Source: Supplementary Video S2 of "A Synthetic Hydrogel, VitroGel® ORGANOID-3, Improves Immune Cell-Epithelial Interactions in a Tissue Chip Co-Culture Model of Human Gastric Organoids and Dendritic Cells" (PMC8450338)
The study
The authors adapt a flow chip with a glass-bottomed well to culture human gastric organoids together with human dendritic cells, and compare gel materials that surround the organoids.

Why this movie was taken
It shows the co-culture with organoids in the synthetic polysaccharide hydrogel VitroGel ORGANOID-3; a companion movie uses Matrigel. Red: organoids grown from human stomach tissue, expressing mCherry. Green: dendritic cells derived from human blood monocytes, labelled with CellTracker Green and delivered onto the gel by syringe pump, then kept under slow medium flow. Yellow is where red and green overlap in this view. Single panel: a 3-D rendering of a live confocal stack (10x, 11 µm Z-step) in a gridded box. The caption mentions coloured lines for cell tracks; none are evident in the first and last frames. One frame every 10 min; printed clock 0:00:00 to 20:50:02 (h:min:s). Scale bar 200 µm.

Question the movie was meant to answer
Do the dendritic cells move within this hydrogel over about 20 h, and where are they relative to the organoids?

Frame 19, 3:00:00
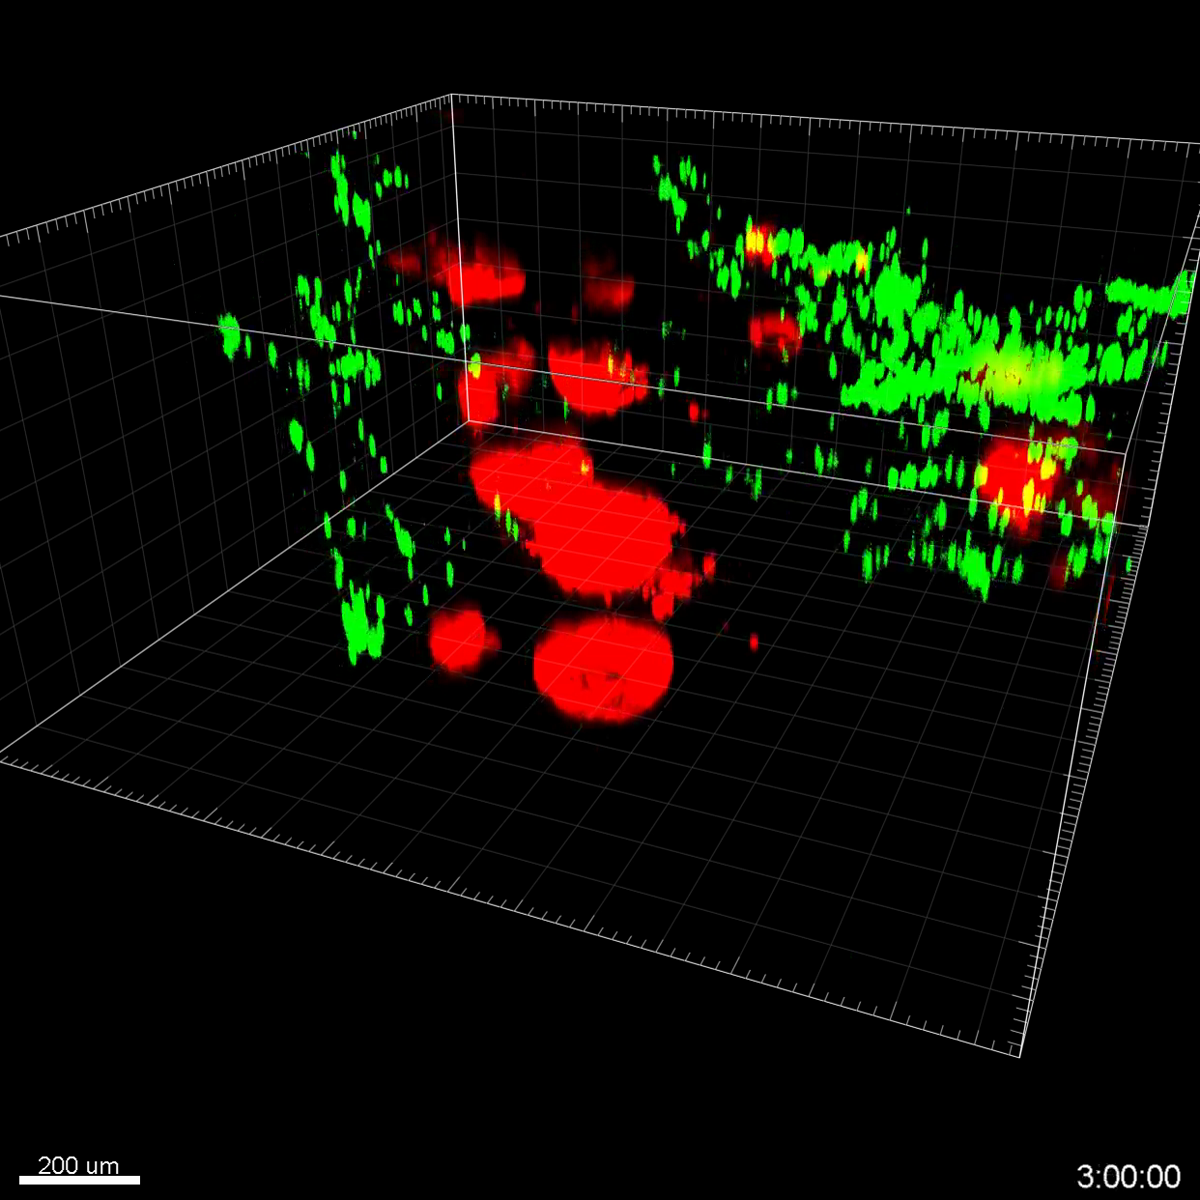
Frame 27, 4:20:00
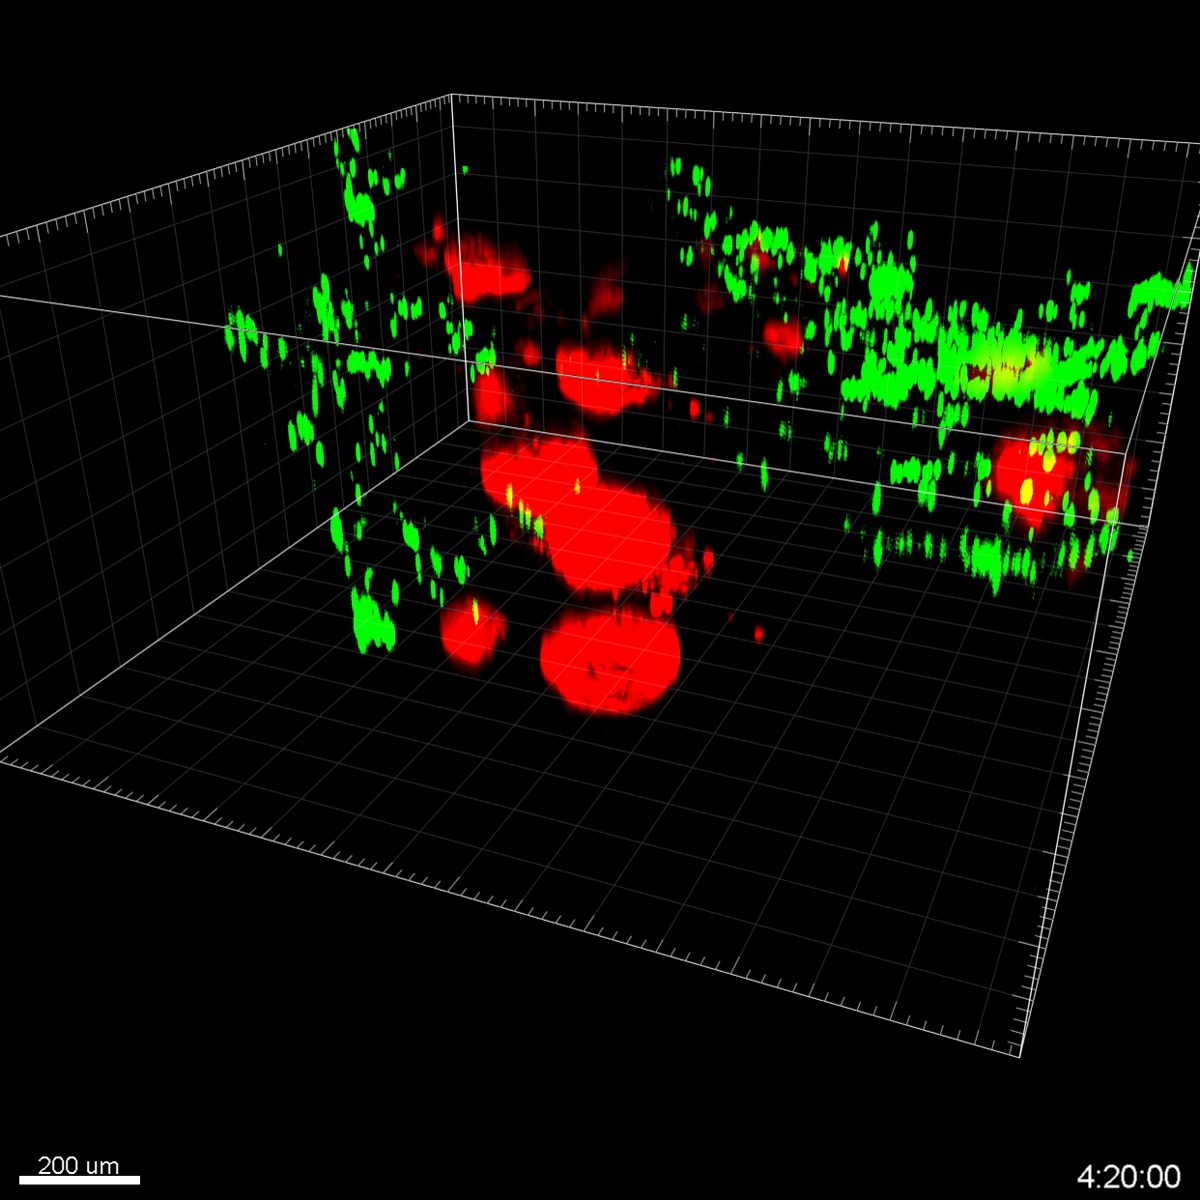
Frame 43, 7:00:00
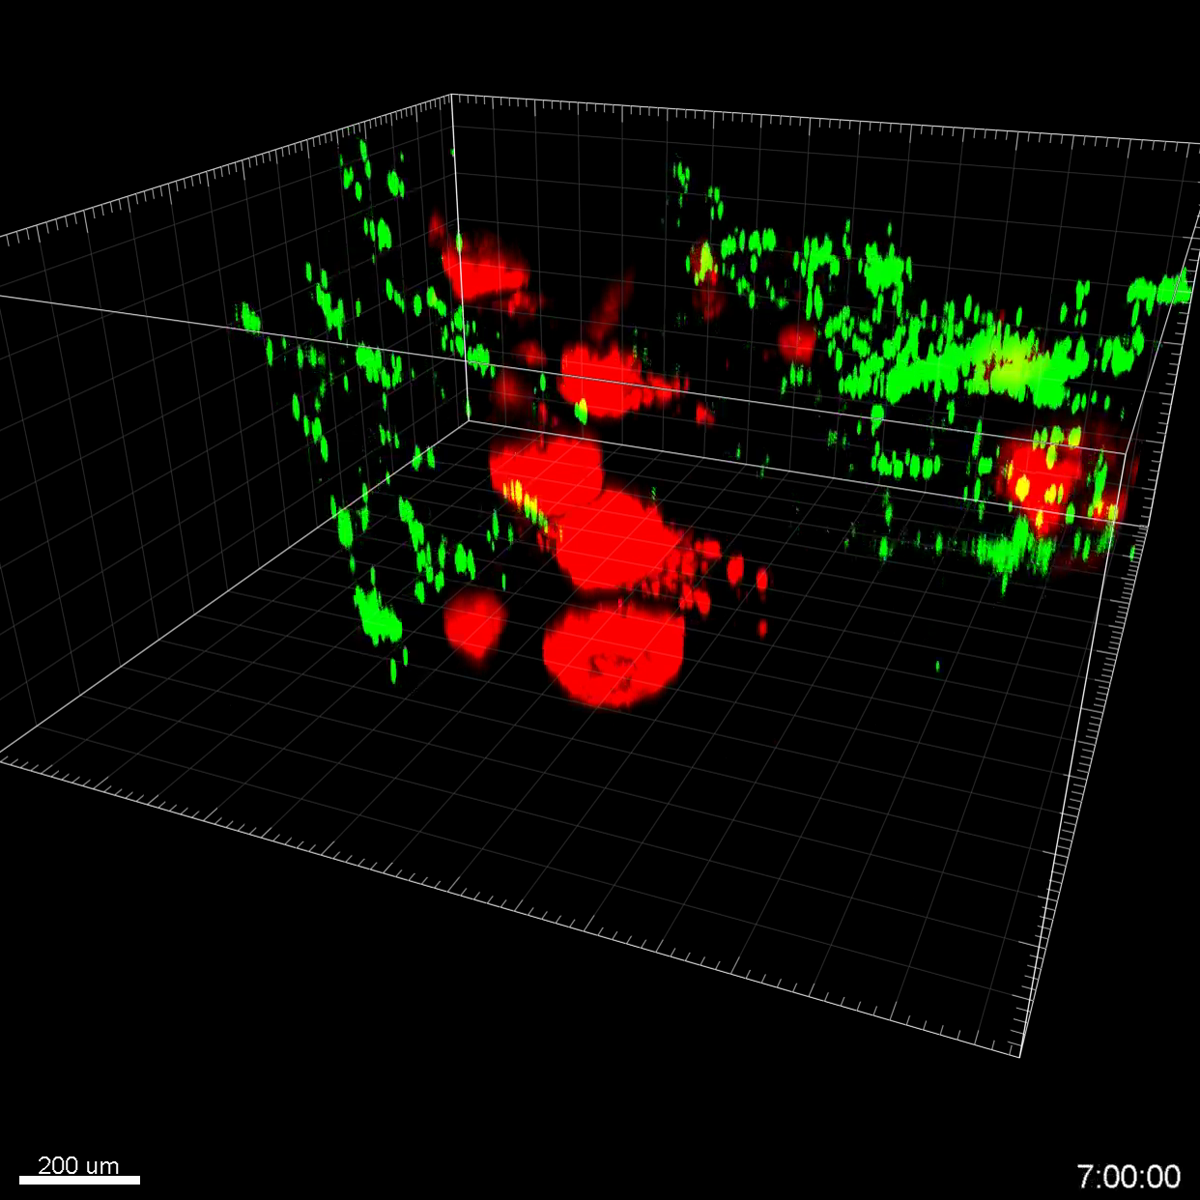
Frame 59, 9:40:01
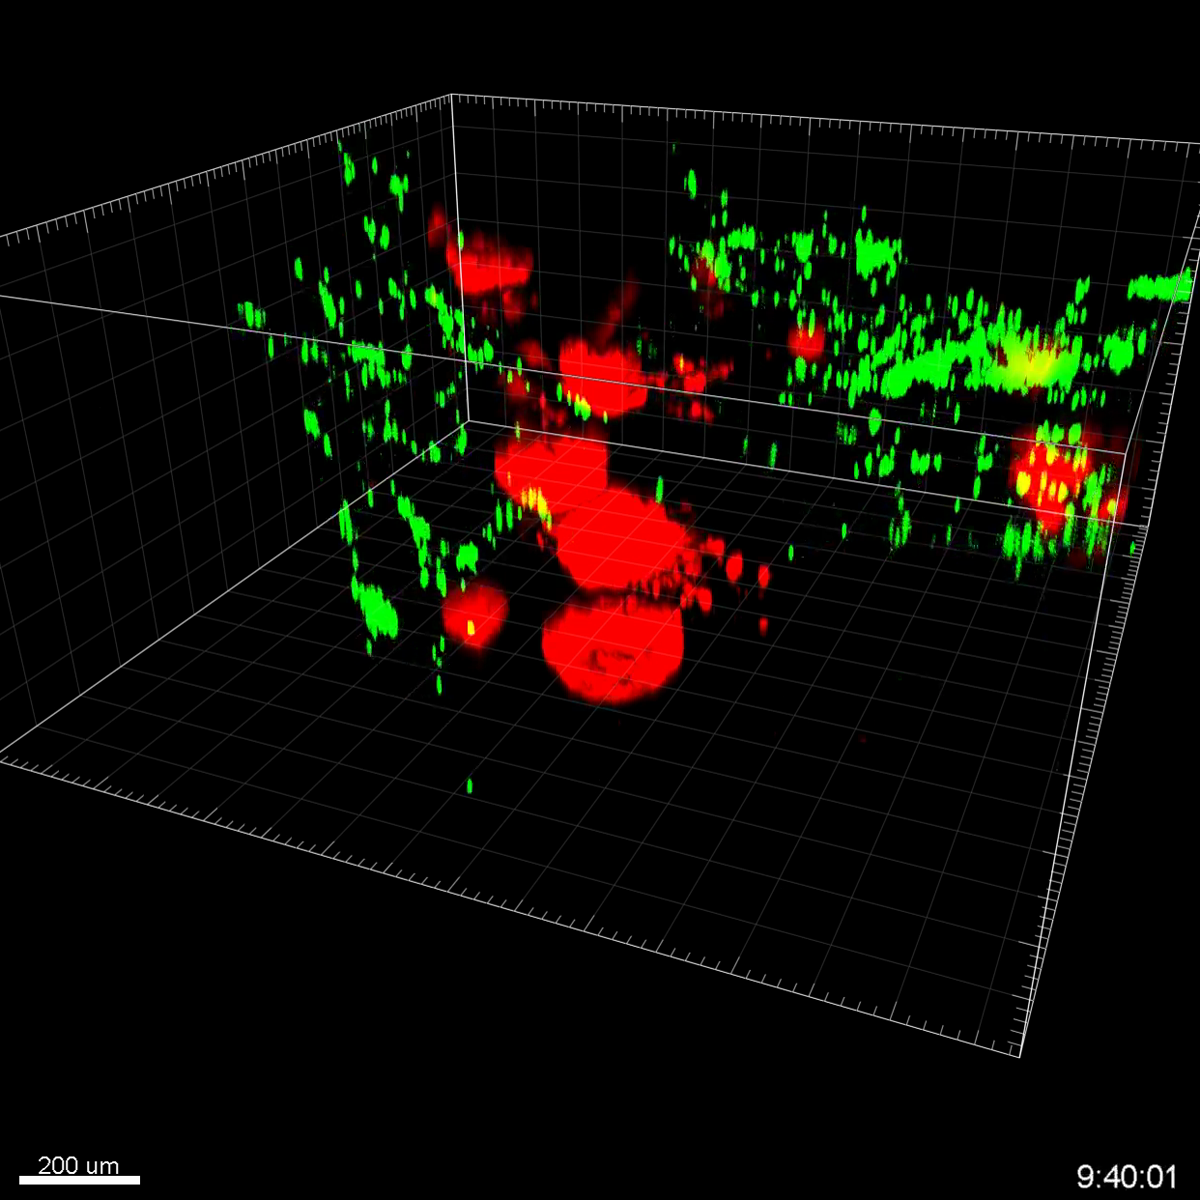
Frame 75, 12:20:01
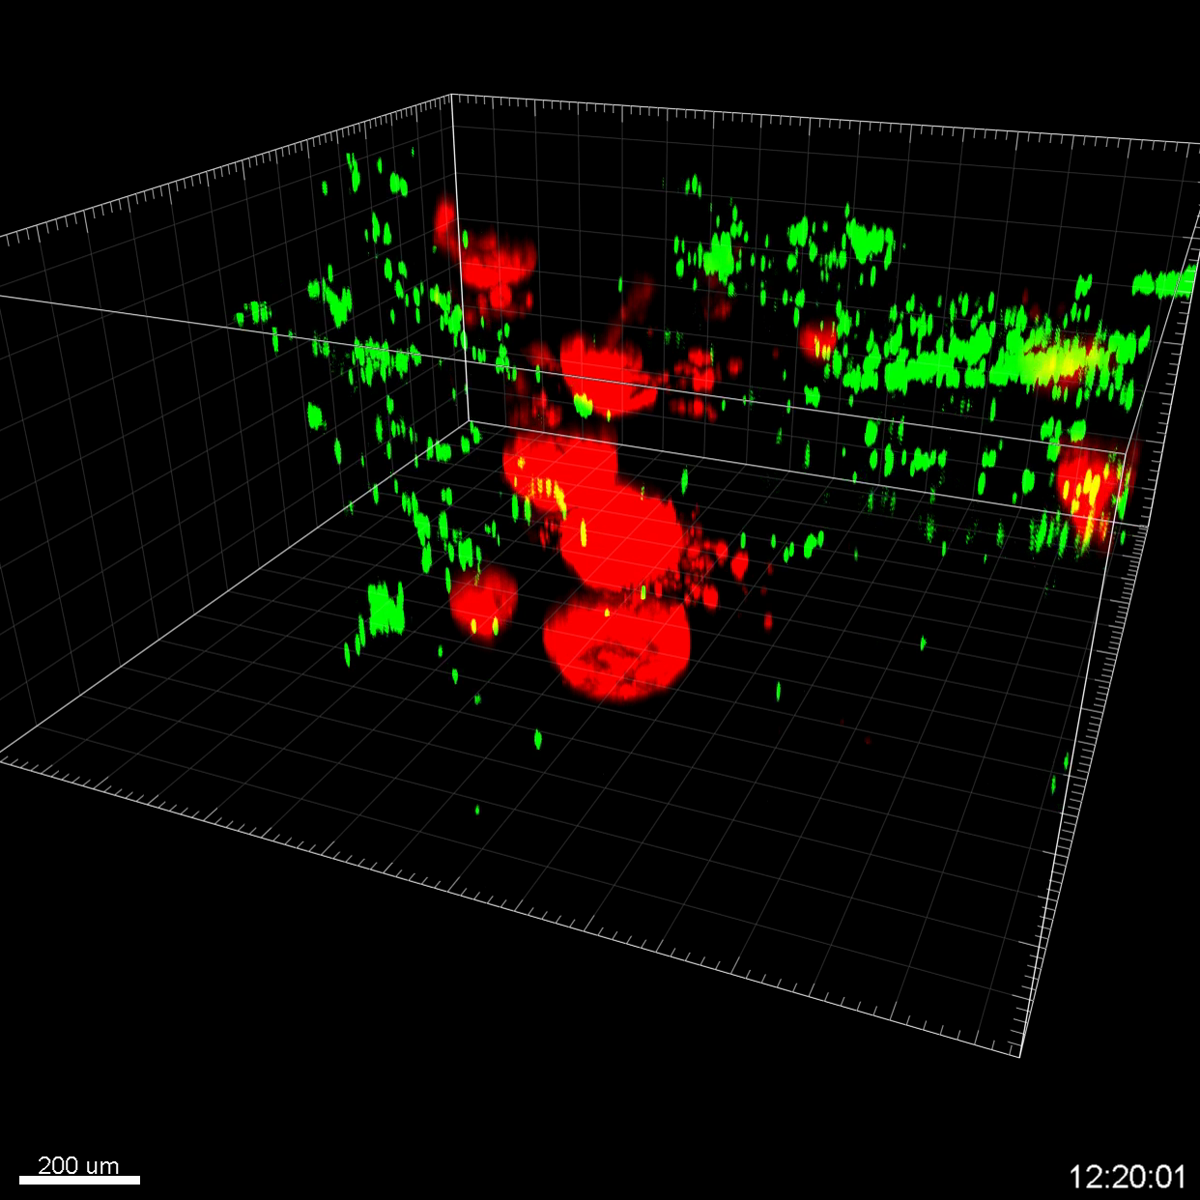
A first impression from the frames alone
Dendritic cells form a lasting file on the fused organoid that shifts from its flank into the seam between lobes. Seen: from about 3:00 a row of CellTracker spots lies along the upper lobe's flank. From about 8-12 h it is concentrated near the waist. By 16:00-20:50 it runs obliquely through the waist onto the lower lobe. Other parts of the same large surface stay almost bare, and some overlap is present in every sampled frame for about 18 h, unlike the intermittent overlap elsewhere. Established: confined leukocytes often follow grooves and interfaces, and epithelial chemokines can retain dendritic cells. Inference: the seam may be a preferred niche, through a groove, weak gel contact, basement-membrane remodelling at fusion or local chemokine. The notes treat this as contact on a flank and do not pick out the seam. Organoid rotation, or cells at another depth lying in front, could look the same.

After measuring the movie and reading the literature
Row of immune cells persists, without entering the seam
A few dendritic cells stay over one side of a two-lobed stomach organoid for about 18 hours, but the three that could be followed did not move closer to the seam between the lobes, and this flattened 3-D view cannot show whether they touch the surface.

Tests that the claim needs come first. True contact, organoid rotation and repetition at other seams could not be tested: there are no Z data, the red surface is saturated, and there is one two-lobed object. The test that could be run, whether cells approach the seam, came out against the claim: 0 of 3 followed spots did.

The row itself is real. Overlap lies over the flank and waist in 108 of 108 frames from about 3 h, as some three to five neighbouring spots, while the upper-right side is mostly bare. The first reader saw this correctly, and the final oblique line too.

That line is not shown to be a file moving into a groove. Between frames 55 and 110, distance to the computed seam goes from 11 to 10, 21 to 28 and 47 to 48 px. The overlap on the lower lobe appears from frame 47, in 53 of 108 frames, and no followed cell was shown to cross to it.

What motion there is looks smooth and shared. The tracks run nearly parallel, and a lone cell off the other side of the organoid speeds up at the same frames; r=0.99 over only nine points. Yet it is not one rigid drift. After subtracting the upper lobe's centroid, all three spots still climb 15-21 px over its outline, and seven left-hand cells moved less in x than the row. My earlier endpoint match in lobe-width fraction hid this. Rotation, gel layers moving by different amounts, or slow crawling over the upper lobe remain possible; the cause is untested.

The seam is not singled out either. Overlap occurs in 106 of 108 frames on the organoid above and 83 on the small one, whose final covered fraction is higher, 11% against 4.5%. The rendering looks projection-like: 30,898 of 32,002 green pixels deep inside the red outline are also bright red. Yellow thus means a shared line of sight. Fusion is unproven, since a line or neck divides the lobes in many frames.

The nearest known work is the source paper. Figure 6C and 6G show dendritic cells gathering beside organoids by 3-4 h and one crawling along a surface. Figure S1 shows crowded organoids that change over 20 h. It names no seam, and the Matrigel movie has no comparable object. Searches found no such report. Left as new is one cell staying 8-14 px from the waist for about 14 h in projection: a single case, to be settled with raw stacks.

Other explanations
1. Organoid rotation with cells attached: fits the smooth parallel residual motion; the red surface is saturated, with no landmarks to test it. The one off-organoid cell moving likewise needs gel motion too. About 35%, overlaps with the best explanation.
2. Cells at another depth along the line of sight, moving with a differently displaced gel layer: fits the projection and the 15-21 px residual. About 35%, also overlapping; raw Z data needed.
3. Slow active crawling over the upper lobe (not into the seam): fits the residual; the paper shows one cell crawling (Figure 6G). Against: three cells and one off-organoid cell move smoothly in the same direction. About 15%.
4. Active relocation into a preferred seam: 0 of 3 followed cells approached it; untested in other objects (one two-lobed object). About 5%.
5. Whole-scene rigid drift or stage motion alone: against, displacement differs among 11 tracks. About 5%.
6. Noise or repeated frames: rejected.

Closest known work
Nearest: PMC8450338, the source paper (opened). Same: dendritic cells accumulate next to gastric organoids within 3-4 h and one crawls along a surface. Different: no row or seam. PMC8152227 (selected passages opened): live tracking of mouse lymphocytes within intestinal organoids, CD103-dependent; different cell, no seam. Leads not opened: PMC9842866, a review of migration assays in hydrogels, and PMC7642591, contact guidance. What is left as new: only that at least one cell (A) stayed 8-14 px from the waist over frames 25-110 in projection, which is a single case. No paper on dendritic cells at an organoid seam was found by title and abstract searches.

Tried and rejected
My first reading, that the row simply drifts with the organoid and gel, rested on matching endpoints of horizontal lobe-width fraction. A 2-D test with more control cells showed a residual upward motion and non-uniform displacement, so I narrowed it. Phase correlation is biased by the static box grid. Automatic tracks merged or swapped close spots, so peak lists and the kymograph were used. Spots A, B and D were linked by eye from the a check lists. The right lobe edge was clipped in a check and remeasured. The lower-lobe segmentation sometimes merges the organoid below and the frame-125 split fails, so axis fractions and frame 125 were not used.

